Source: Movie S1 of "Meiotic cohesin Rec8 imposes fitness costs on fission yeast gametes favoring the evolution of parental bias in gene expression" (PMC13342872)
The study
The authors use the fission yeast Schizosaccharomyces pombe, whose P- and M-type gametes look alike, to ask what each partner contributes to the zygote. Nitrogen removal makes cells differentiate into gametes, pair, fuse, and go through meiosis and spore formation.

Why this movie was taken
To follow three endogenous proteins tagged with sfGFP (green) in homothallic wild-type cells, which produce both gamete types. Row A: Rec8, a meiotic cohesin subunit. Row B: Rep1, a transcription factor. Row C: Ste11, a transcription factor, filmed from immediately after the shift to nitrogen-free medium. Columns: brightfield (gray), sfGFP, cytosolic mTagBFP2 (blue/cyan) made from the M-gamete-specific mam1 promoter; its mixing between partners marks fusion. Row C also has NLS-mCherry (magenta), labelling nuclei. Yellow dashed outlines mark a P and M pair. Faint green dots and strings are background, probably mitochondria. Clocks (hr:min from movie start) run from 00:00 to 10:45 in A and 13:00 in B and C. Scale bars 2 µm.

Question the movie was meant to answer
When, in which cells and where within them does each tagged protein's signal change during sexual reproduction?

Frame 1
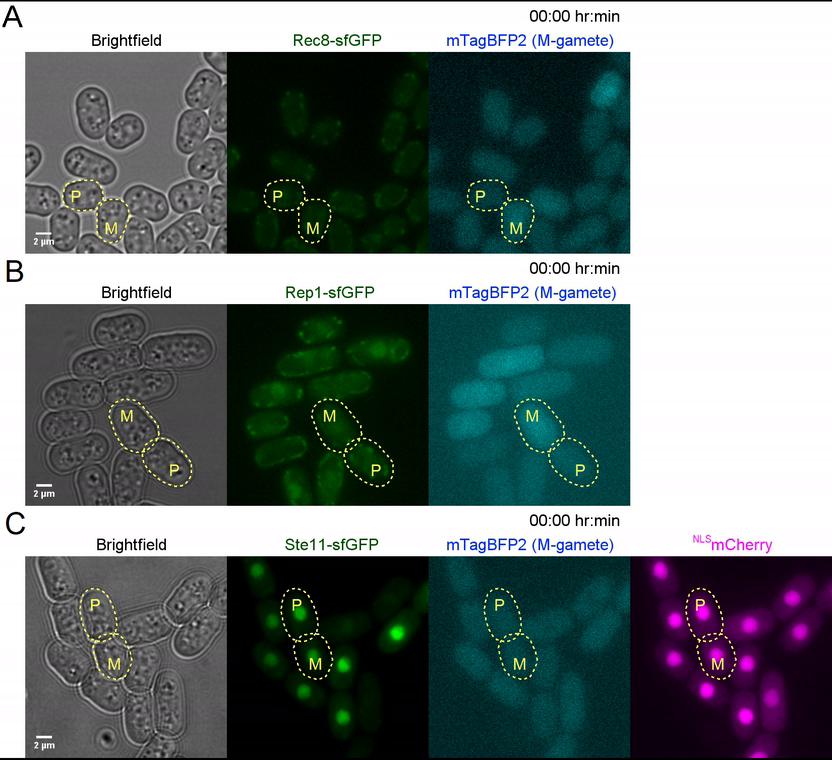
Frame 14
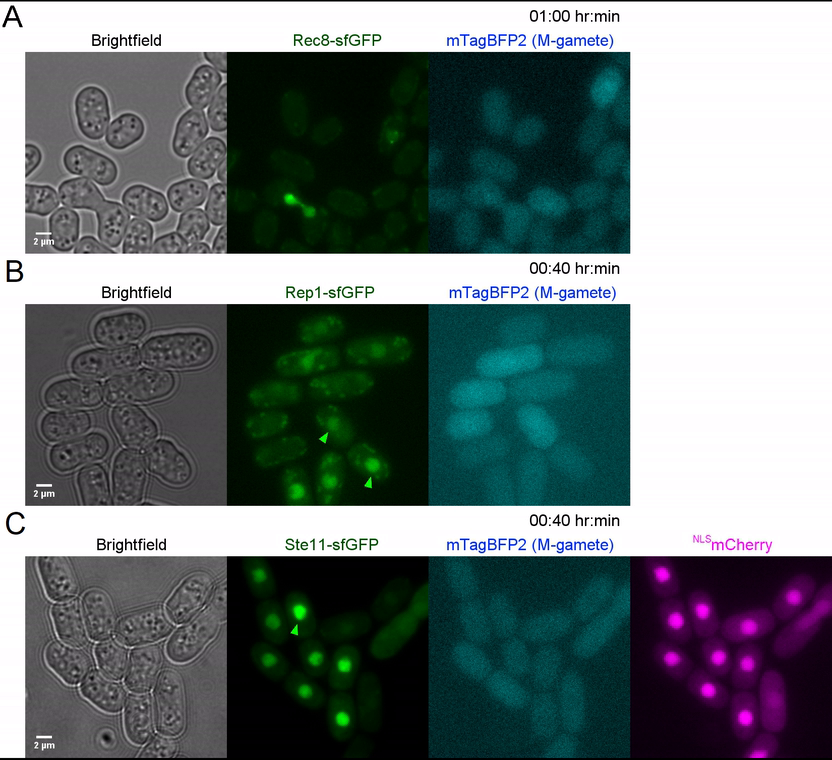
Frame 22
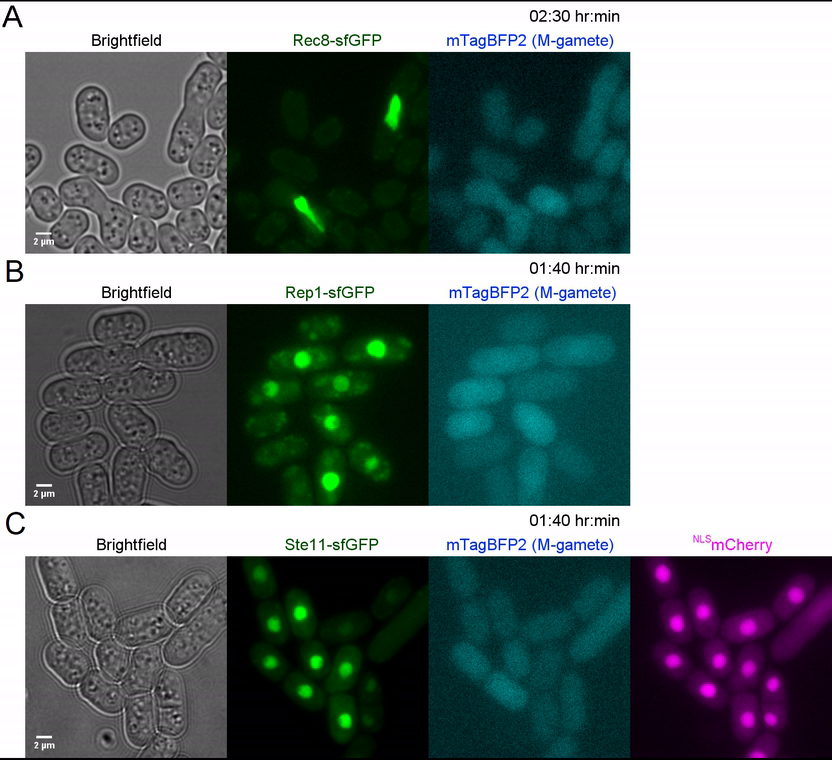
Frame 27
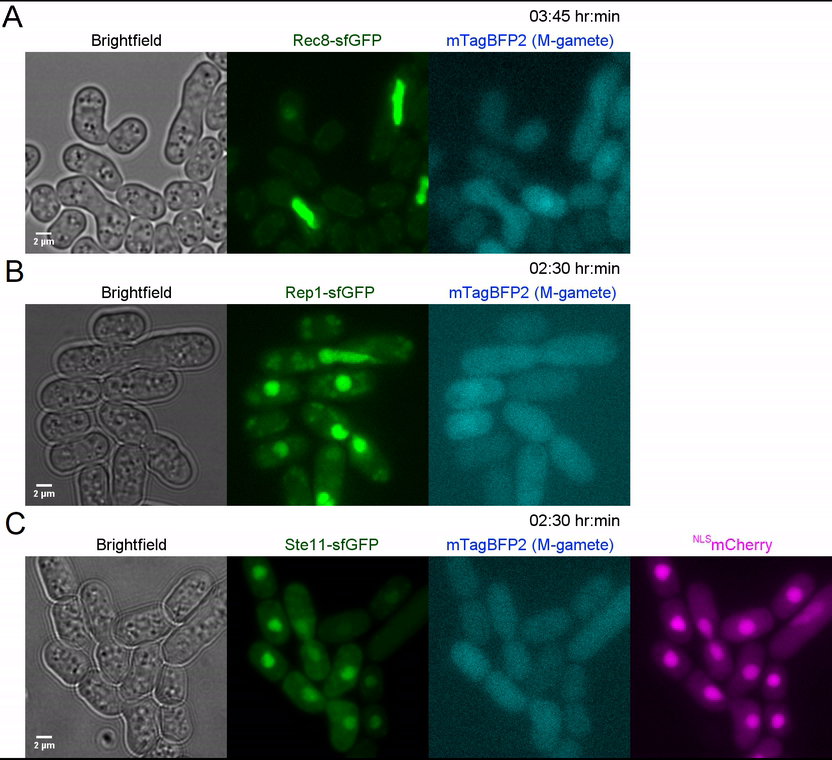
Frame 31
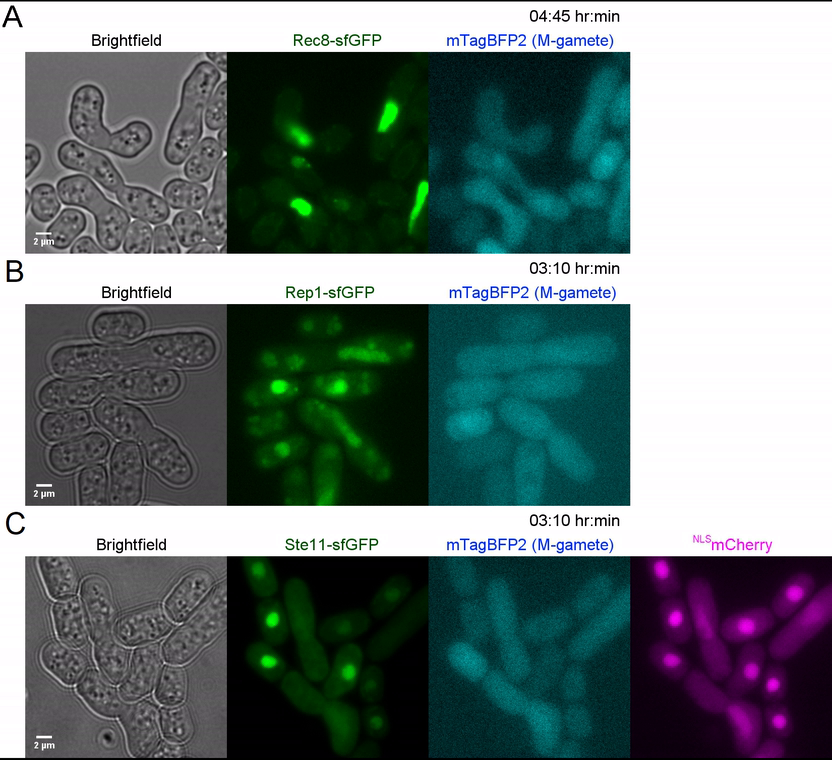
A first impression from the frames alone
P gametes switch on nuclear Rec8, a meiotic cohesin, before fusion; M shows it only when the cytoplasms mix. Seen: in four pairs a Rec8 focus or rounded nuclear signal appears in the mTagBFP2-poor partner while mTagBFP2 is still mostly in the other; M's nucleus gains Rec8 only at or after mixing. Established: entry into meiosis is usually described as a zygotic decision that needs information from both mating types. Inference: P is already meiotically primed as a haploid gamete, and M may receive Rec8 or an inducer through the fusion pore. Look-alike gametes would then make unequal contributions to the zygote.

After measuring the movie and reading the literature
P gametes switch on Rec8 before fusion
In all four measured fission yeast pairs the P-type gamete made the meiotic cohesin Rec8 before fusing and its M-type partner showed it later; this is real, but it is the headline result of the paper the movie comes from, which also shows that M can start before fusion.

In starved fission yeast, P and M gametes look alike, pair, fuse and enter meiosis. The first reader saw the meiotic cohesin Rec8 light the P nucleus before fusion, and M only as the cytoplasms mix.

What counts against the full claim comes first. M does not need fusion. With only M's copy tagged and P lacking rec8, M lights about 10 min before mixing in one of two pairs; the other is unclear until mixing. The paper plots some M onsets at -15 min and an M signal about a third of P's before fusion, and a few percent of unfused Rec8-positive gametes are M.

The P-first observation holds. In four of four row A pairs P rises while the M-made blue protein is still unequal, about 15-45 min before it evens out; M rises at mixing or one frame later. The limits are real: one field, 15-min steps with repeated frames, early signals that overlap the widest baseline and so rest on each cell's own history, drawn arrowheads that inflate large discs, no clean earlier frame for the marked pair, and a bending pair typed from a small blue difference that was earlier reversed.

It repeats. In Movie S5 with only P tagged, P lights 10-40 min before mixing in two of two pairs. In S10 two of two outlined P cells light, and one stays unfused (Fig. 3A). In the one marked pair lacking two M-pheromone genes, M lights first, as the paper reports for n=30.

So P is primed as a haploid cell and contributions are unequal: that part of the interpretation stands. The pore does pass Rec8 or its message: with P-only tag, the M nucleus rises from 1 to 11 within 20 min of mixing in two of two pairs. This is small and expected of a shared cytoplasm. An inducer through the pore is not needed to start M, though a later boost is untested. The cause, an earlier pheromone-Ste11-Rep1 response in P, is the paper's genetics and not my measurement.

Nothing in the main claim is new. The source paper states a 29 ± 9 min P lead before fusion and cites this movie, and it includes the single-parent tags the reader proposed. The nearest earlier paper I opened showed pheromone inducing meiotic genes in unfused cells, with rep1 rising 24-fold with M-factor and 10-fold with P-factor. The finding is real, correctly spotted and already published.

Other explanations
1. M's first Rec8 is all imported from P: about 10% as sole cause; about 85% that import adds to it after fusion. For: with P-only tag, M nucleus rises in 2 of 2 pairs, 1 at mixing, 6-7 then 11 in the next 20 min, faint M nucleus in Fig. 2C. Against: M-only tagged Rec8 before mixing, 1 of 2 pairs; M-side rec8 transcription around or just before fusion (Fig. S2F).
2. An inducer crossing the pore is required to turn M on: about 10%. Against: same prefusion M signal; Rep1 in M before fusion (Fig. 1E). For: in row A 4 of 4 M cells, and the second M-only pair, are clear only at or after mixing. A postfusion boost is not excluded.
3. Fusion precedes the visible BFP change: under 5% for P. Against: P leads by 2-3 frames in two row A pairs, by 30-40 min in one S5 pair with BFP flat at about 100 vs 184-198; an S10 P cell stays unfused.
4. BFP bleed or reporter burden in M: under 3%. Against: reversal with the same reporter; with NLS-mCherry placed in either type, unfused Rec8-positive gametes are mostly P (Fig. S6B,C; this is frequency, not timing in pairs).
5. Arrowheads, dots or focus: under 2%; artefact present in large discs, absent in pairs 2-4, which carry no arrowheads.

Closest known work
PMC13342872 (source, opened): same finding, same movie, quantified and explained; nothing in the main claim is left as new.
PMC1693924 (opened by passages), nearest earlier paper: pheromone alone induces meiotic genes in unfused cells; rep1 24.0-fold with M-factor (P cells), 10.0-fold with P-factor (M cells); rec25 9.9 and 9.3. Differs: populations, responses described as very similar in both types, no Rec8 protein or pair timing.
PMC8061692 (opened by passages): Rec8-GFP foci called prefusion, about 10-20 min before karyogamy. Differs: homozygous tag, no P/M comparison found.
PMC7815208 (opened by passages): fusion triggers Mei3-Pat1-Mei2 entry. Differs: no parental Rec8 comparison found.
PMC5031616 (search hit only, a check, not opened).

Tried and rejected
16-px discs and whole-movie traces: outlines, arrowheads and moving nuclei enter them. Quiet-cell baseline: maximum 59 is as large as real early signals; same-cell earlier frames used instead. Even frame timing: rejected because of repeats. High-gain BFP in S5 saturates; raw medians used. 'M only at mixing' as a rule: rejected on 1 of 2 M-only pairs plus Fig. 1C,D. S4 and S6 not opened.

